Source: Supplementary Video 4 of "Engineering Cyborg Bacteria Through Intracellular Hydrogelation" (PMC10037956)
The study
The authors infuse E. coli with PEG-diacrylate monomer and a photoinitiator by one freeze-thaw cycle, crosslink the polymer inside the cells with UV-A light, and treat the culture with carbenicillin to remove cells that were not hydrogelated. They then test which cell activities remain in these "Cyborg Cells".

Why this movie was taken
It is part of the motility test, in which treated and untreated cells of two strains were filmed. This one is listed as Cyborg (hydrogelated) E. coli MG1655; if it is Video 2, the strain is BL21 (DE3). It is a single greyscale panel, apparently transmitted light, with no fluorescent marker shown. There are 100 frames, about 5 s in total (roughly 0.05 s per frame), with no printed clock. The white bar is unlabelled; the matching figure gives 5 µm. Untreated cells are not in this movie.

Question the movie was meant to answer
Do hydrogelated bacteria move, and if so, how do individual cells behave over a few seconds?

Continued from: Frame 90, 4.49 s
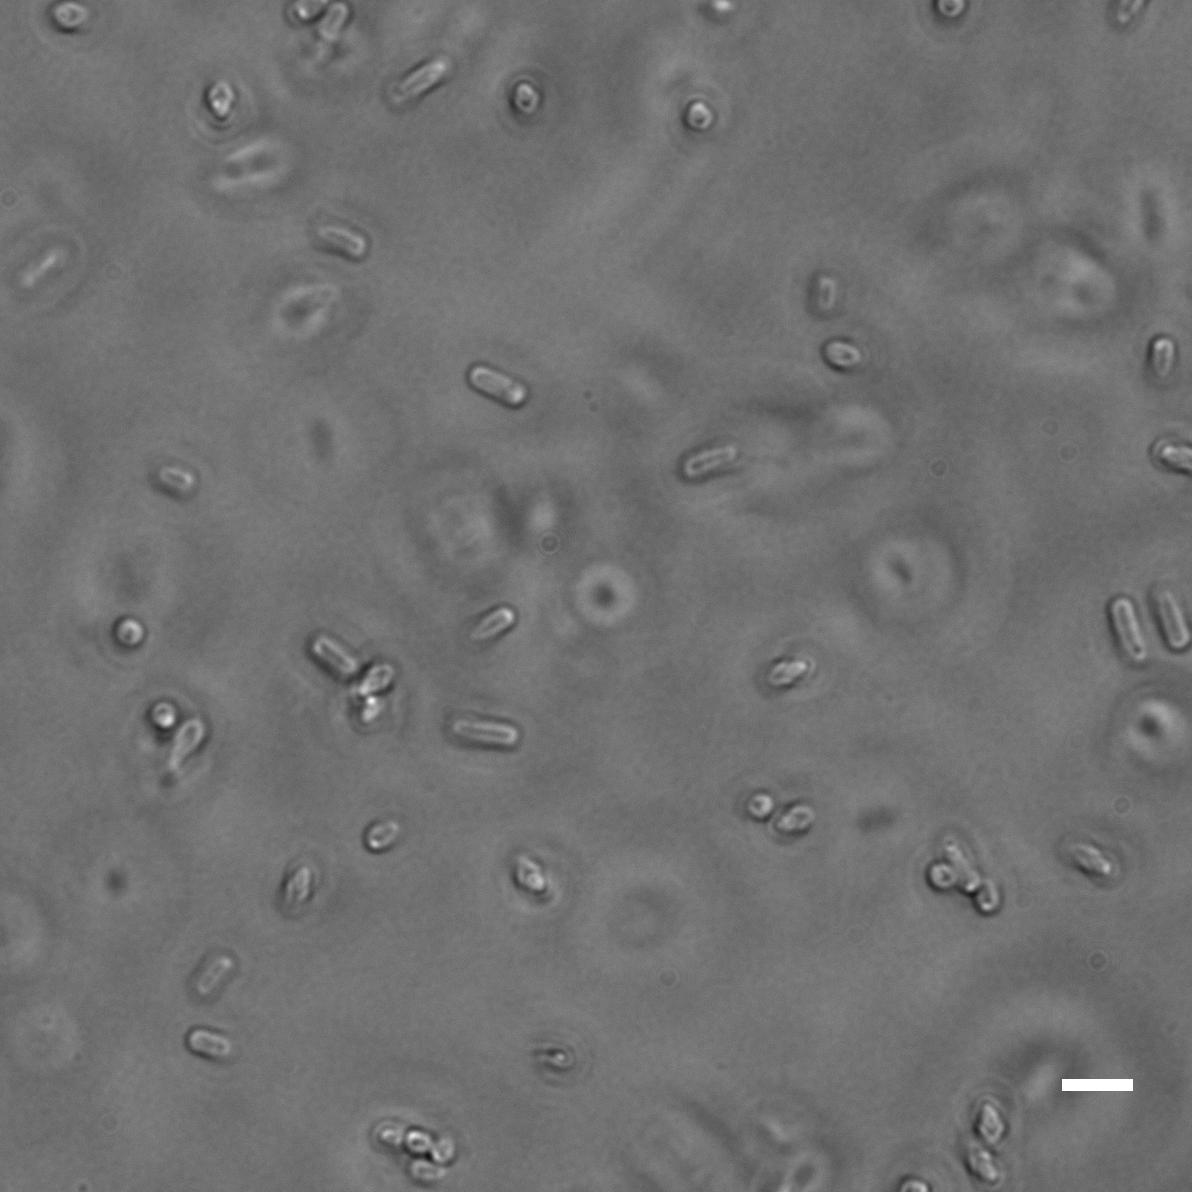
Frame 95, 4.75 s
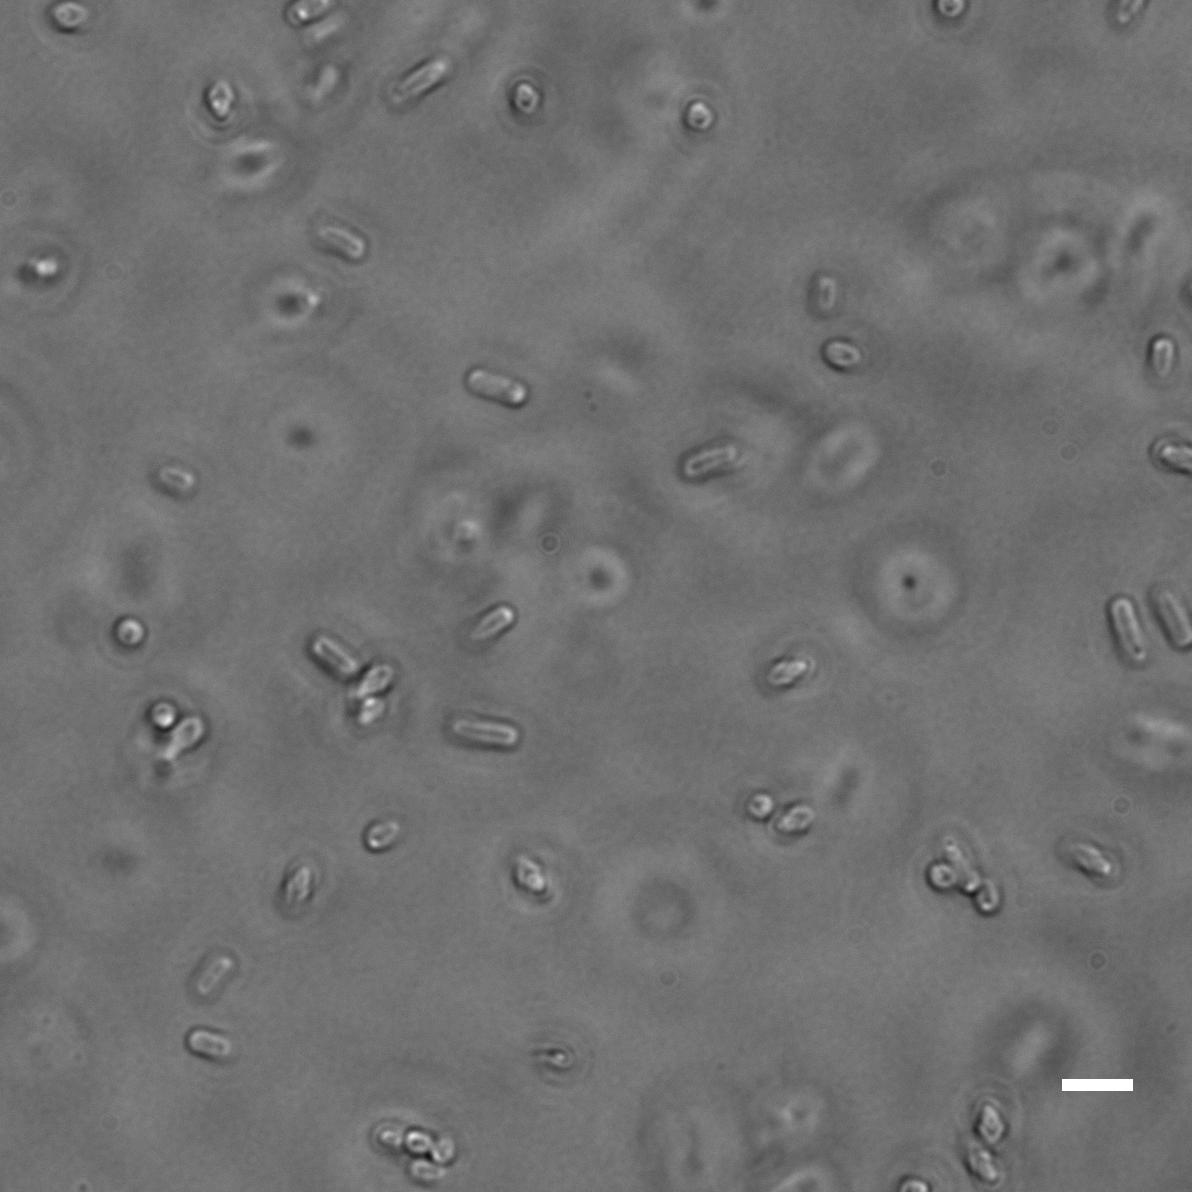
The loose gelled cells keep tumbling through depth without running, and the longest displacement I can follow again runs across the cell's axis. The dim deep rod beside the adhered pair right of centre moves about 3 µm steadily past them, near 13 µm/s if timing is real, while turning roughly 60° from crosswise to nearly upright. Flagella should push it along its length, so drift fits better, though its tilt is poorly resolved.

Below the two parallel rods at right, the long rod, end-on until now, lies down within about 0.1 s and stays down. The deep cell left of that pair does the opposite, standing on end by 4.60 to 4.65 s with a shift under 1 µm. Opposite tipping in neighbours points to independent thermal tumbling rather than shared flow. The rod by the round cell at left swings its lower end closer beneath its steady upper end.

The mid-field rod, which had swept through a wide arc earlier, now rocks by only several degrees about its bright pole, so it may be held more firmly, at least for the moment.

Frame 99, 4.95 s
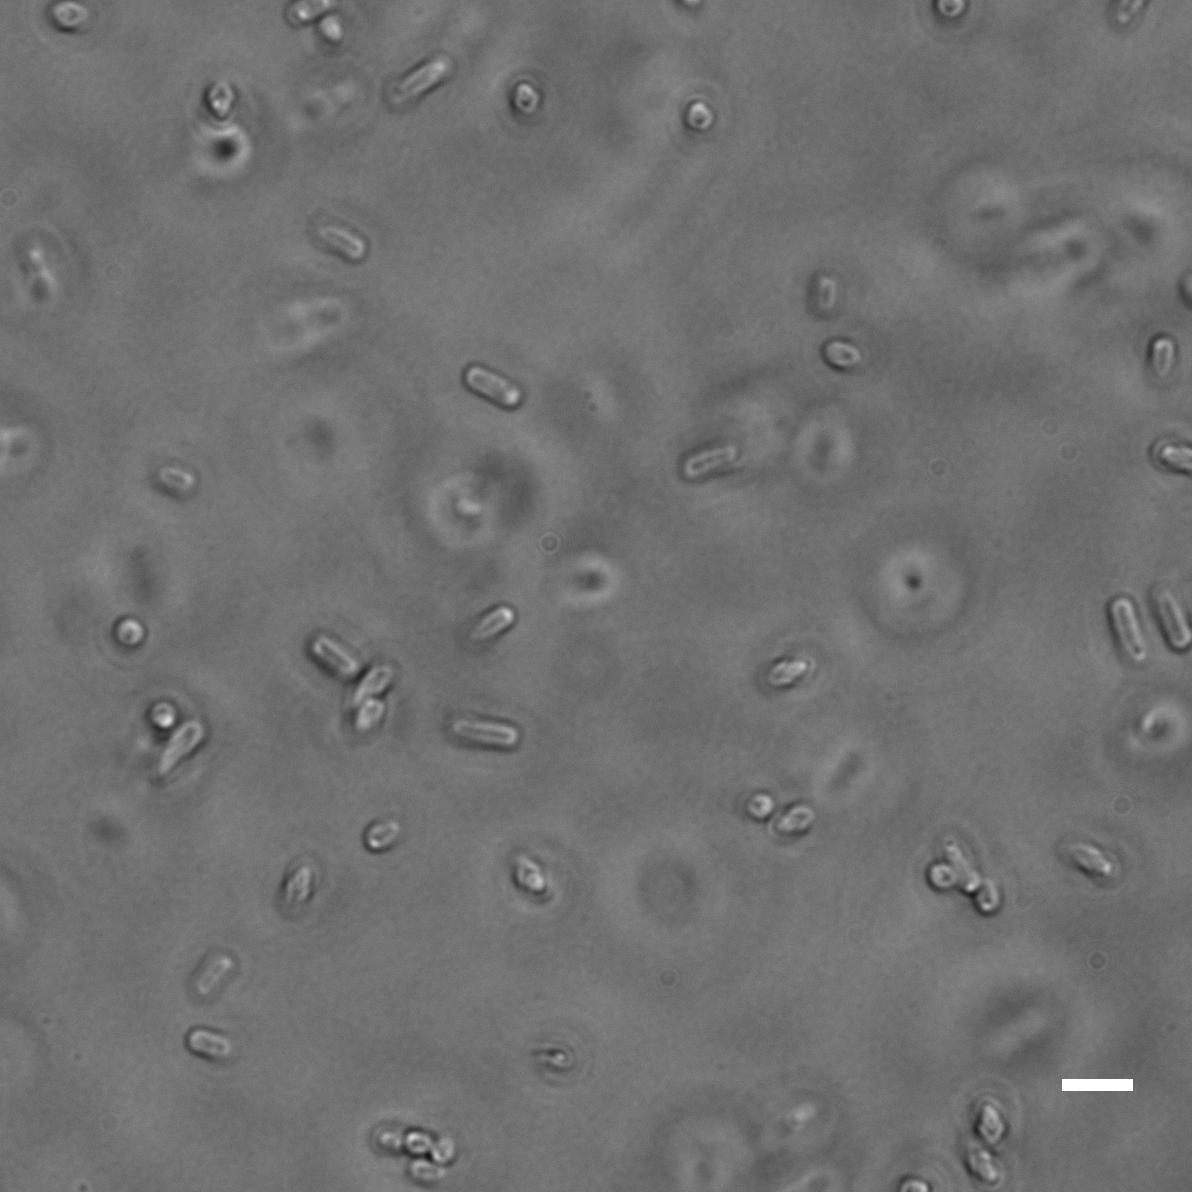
The loose gelled cells end the movie still tumbling in place, and again a drift fails to become a run. The deep rod that slid past the adhered pair now stays within about 1 µm, flattening and then steepening. The long rod below the parallel rods at right, which had lain down, stands nearly on end in the last 0.05 s. At upper left, two end-on cells lay out into rods. The rod by the round cell at left lifts its lower end back into focus around its steady upper end, and the lower cells of the cluster beside it also tilt.

Over about 5 s, no cell I could follow made a sustained lengthwise run. The spread of their positions grows roughly in proportion to time and successive steps point in unrelated directions, as in diffusion. In the long rod at right, turning and wandering both outpace what is expected of such a rod in water by about the same factor, near twelve, which is what sped-up playback of passive motion would give. Weak torque remains possible with timing unverified. This cannot show that gelation stopped swimming, because untreated cells are absent from this clip, so it neither demonstrates nor excludes preserved motility.

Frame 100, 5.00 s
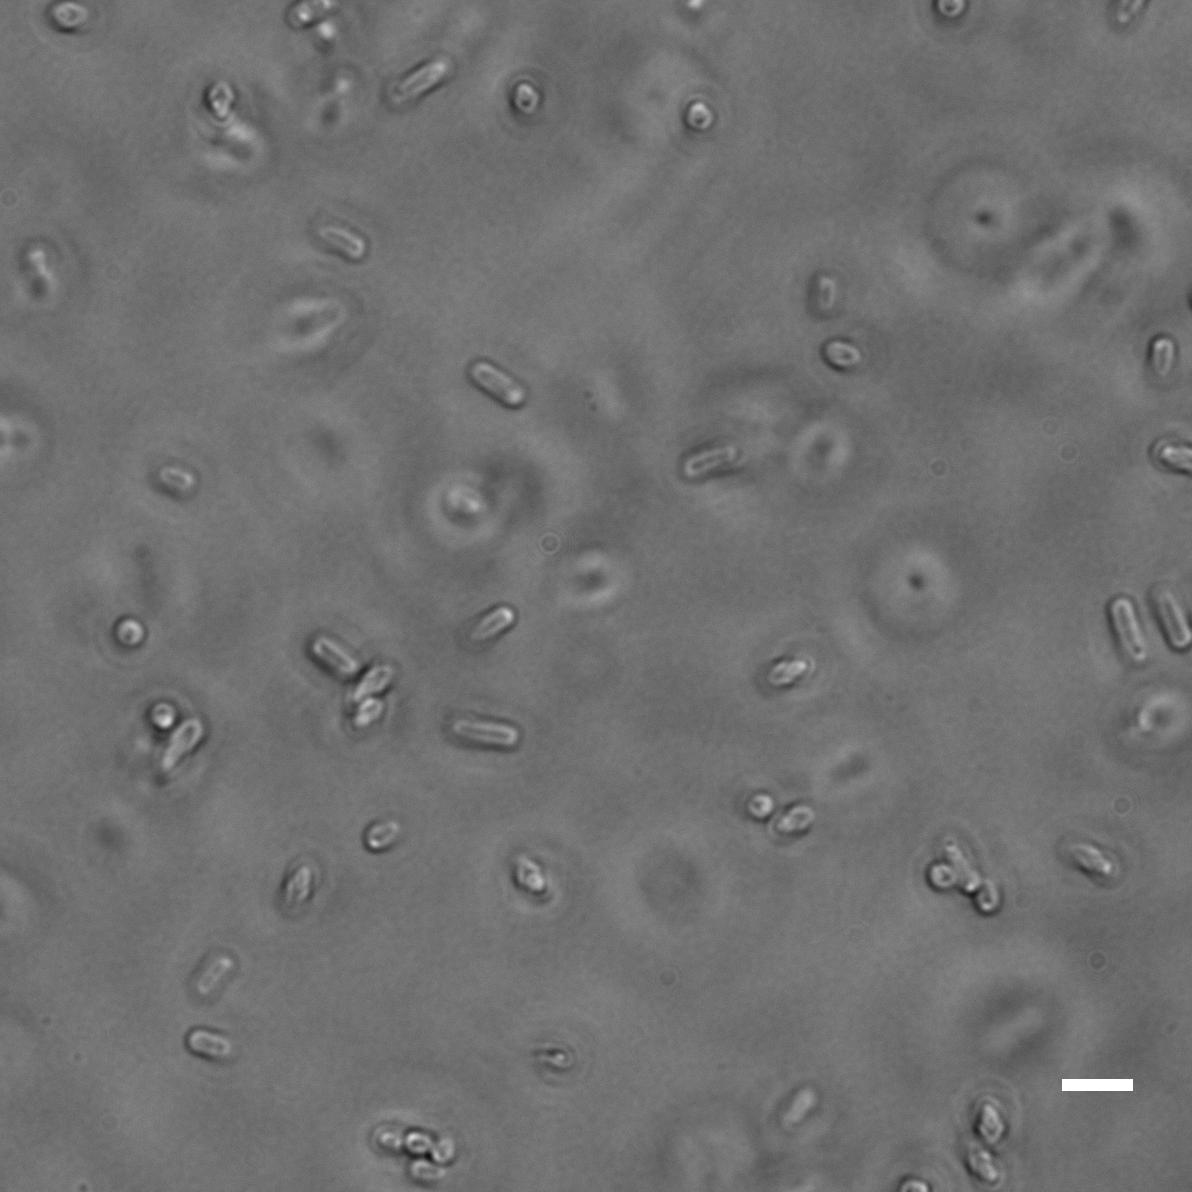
The loose gelled cells make one more set of independent turns in this final frame step, still with little net travel. A blurred cell near the upper left swings by roughly 30° from oblique toward upright, shifting under about 1 µm, although tipping through depth may exaggerate its turn. The dark, end-on cell near it lays out into a short oblique shape, and a deep cell near the lower edge also lies down and sharpens into a full rod. The deep rod near the adhered pair flattens by roughly 30°, continuing its rocking rather than starting a run.

Real-time Brownian rotation should turn short rods only about 5 to 10° in 0.05 s, so these larger turns still favour sped-up playback, though weak flagellar torque could contribute. The mid-field rod shifts its bright pole by only a few tenths of a micron, as expected of attachment there, while most sharply focused cells hold still. My conclusion is unchanged: many cells are mobile, but swimming is not demonstrated.

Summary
These *E. coli* should contain a polymer network in the cytoplasm. Swimming would need assembled flagella, an energised membrane and working motors; tumbling would also need CheY to diffuse through the gelled interior. The movie shows only the resulting body motion. From 0.00 to 5.00 s, most sharply focused rods hold position, probably adhered to the glass. Loose cells, many at other depths, turn, tip end-on and drift independently, so neither stage movement nor uniform flow explains the motion. Two rods pivot about one end: the rod beside the round cell at left about its upper end, and the mid-field rod about its brighter pole, which suggests attachment there. The best swimming candidates fail on follow-up: the upper-right rod moves about 3.5 µm lengthwise by 1.87 s but does not continue by 2.17 s, the deep rod drifting at 2.83 s stays local by 3.18 s, and the cell near the top drifts at 3.69 s but stays local by 3.99 s before wandering out of the field. Displacements of most followed cells spread roughly in proportion to time, and successive steps are nearly uncorrelated, as in diffusion. For the long rod at right, rotation and translation are both about twelve times what is expected in water, so passive thermal motion in sped-up playback is the leading explanation; weak motor torque remains possible.

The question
Partly answered. Many treated cells move: comparing 0.00, 1.62, 2.83, 4.24 and 5.00 s shows loose cells reoriented, tilted or displaced while adhered neighbours stay fixed. No cell I could follow makes a sustained lengthwise run, and several larger displacements (2.47, 4.49, 4.75 s) run across the cell axis, which fits drift better than propulsion. If playback is sped up about twelvefold, a steady swimmer at 10 µm/s would jump about 6 µm per frame, whereas the largest steps of followed cells are near 3 µm. The movie therefore does not demonstrate swimming. Nor does it show that gelation abolishes swimming: adhered cells cannot reveal their motors, cells may leave focus, timing is unverified, and untreated cells are absent here. The companion movie listed as untreated MG1655 does not supply a clear swimming control: the few loose cells I followed there also tumble and drift without runs, spreading at a similar rate, so the untreated culture, as filmed, may not have been swimming either. Motility-activating mutations upstream of *flhDC* vary among K-12 strains (PMC11237407), so motility of the starting stock matters. This recording fits the treated MG1655 entry, since the movie listed as treated BL21 (DE3) is a different one.

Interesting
First, the mid-field rod turns by a net 140° or so in one sense between 0.00 and 4.24 s, despite reversals, then stays within roughly 10 to 15° of that angle to 5.00 s. Its bright pole stays within about 1.6 µm throughout while the other pole sweeps over more than 6 µm, so it behaves as a cell attached near one pole. The late quiet could be firmer adhesion; chance rotation or weak motor torque could also explain the net turn. Confidence is moderate in the attachment, low in the cause of the turn; longer, timed recordings with a motor-defective (*motA*) mutant and a protonophore would separate these.

Second, the bright end of that rod travels with the cell as it turns and is also the end it pivots on. It could mark uneven gel, an aggregate or a plasmolysis space; an attached pole lying at a different depth from the rest of the cell could also produce it. Confidence is low; fluorescent gel and membrane labels with focal stacks would test it.

Third, I see no long filaments, although carbenicillin can cause filamentation in growing cells by blocking septation. This fits cells that were not growing, but lysis may have removed filaments. Confidence is moderate in the absence, low in the cause; length distributions before and after carbenicillin, with ungelled controls, would test it.

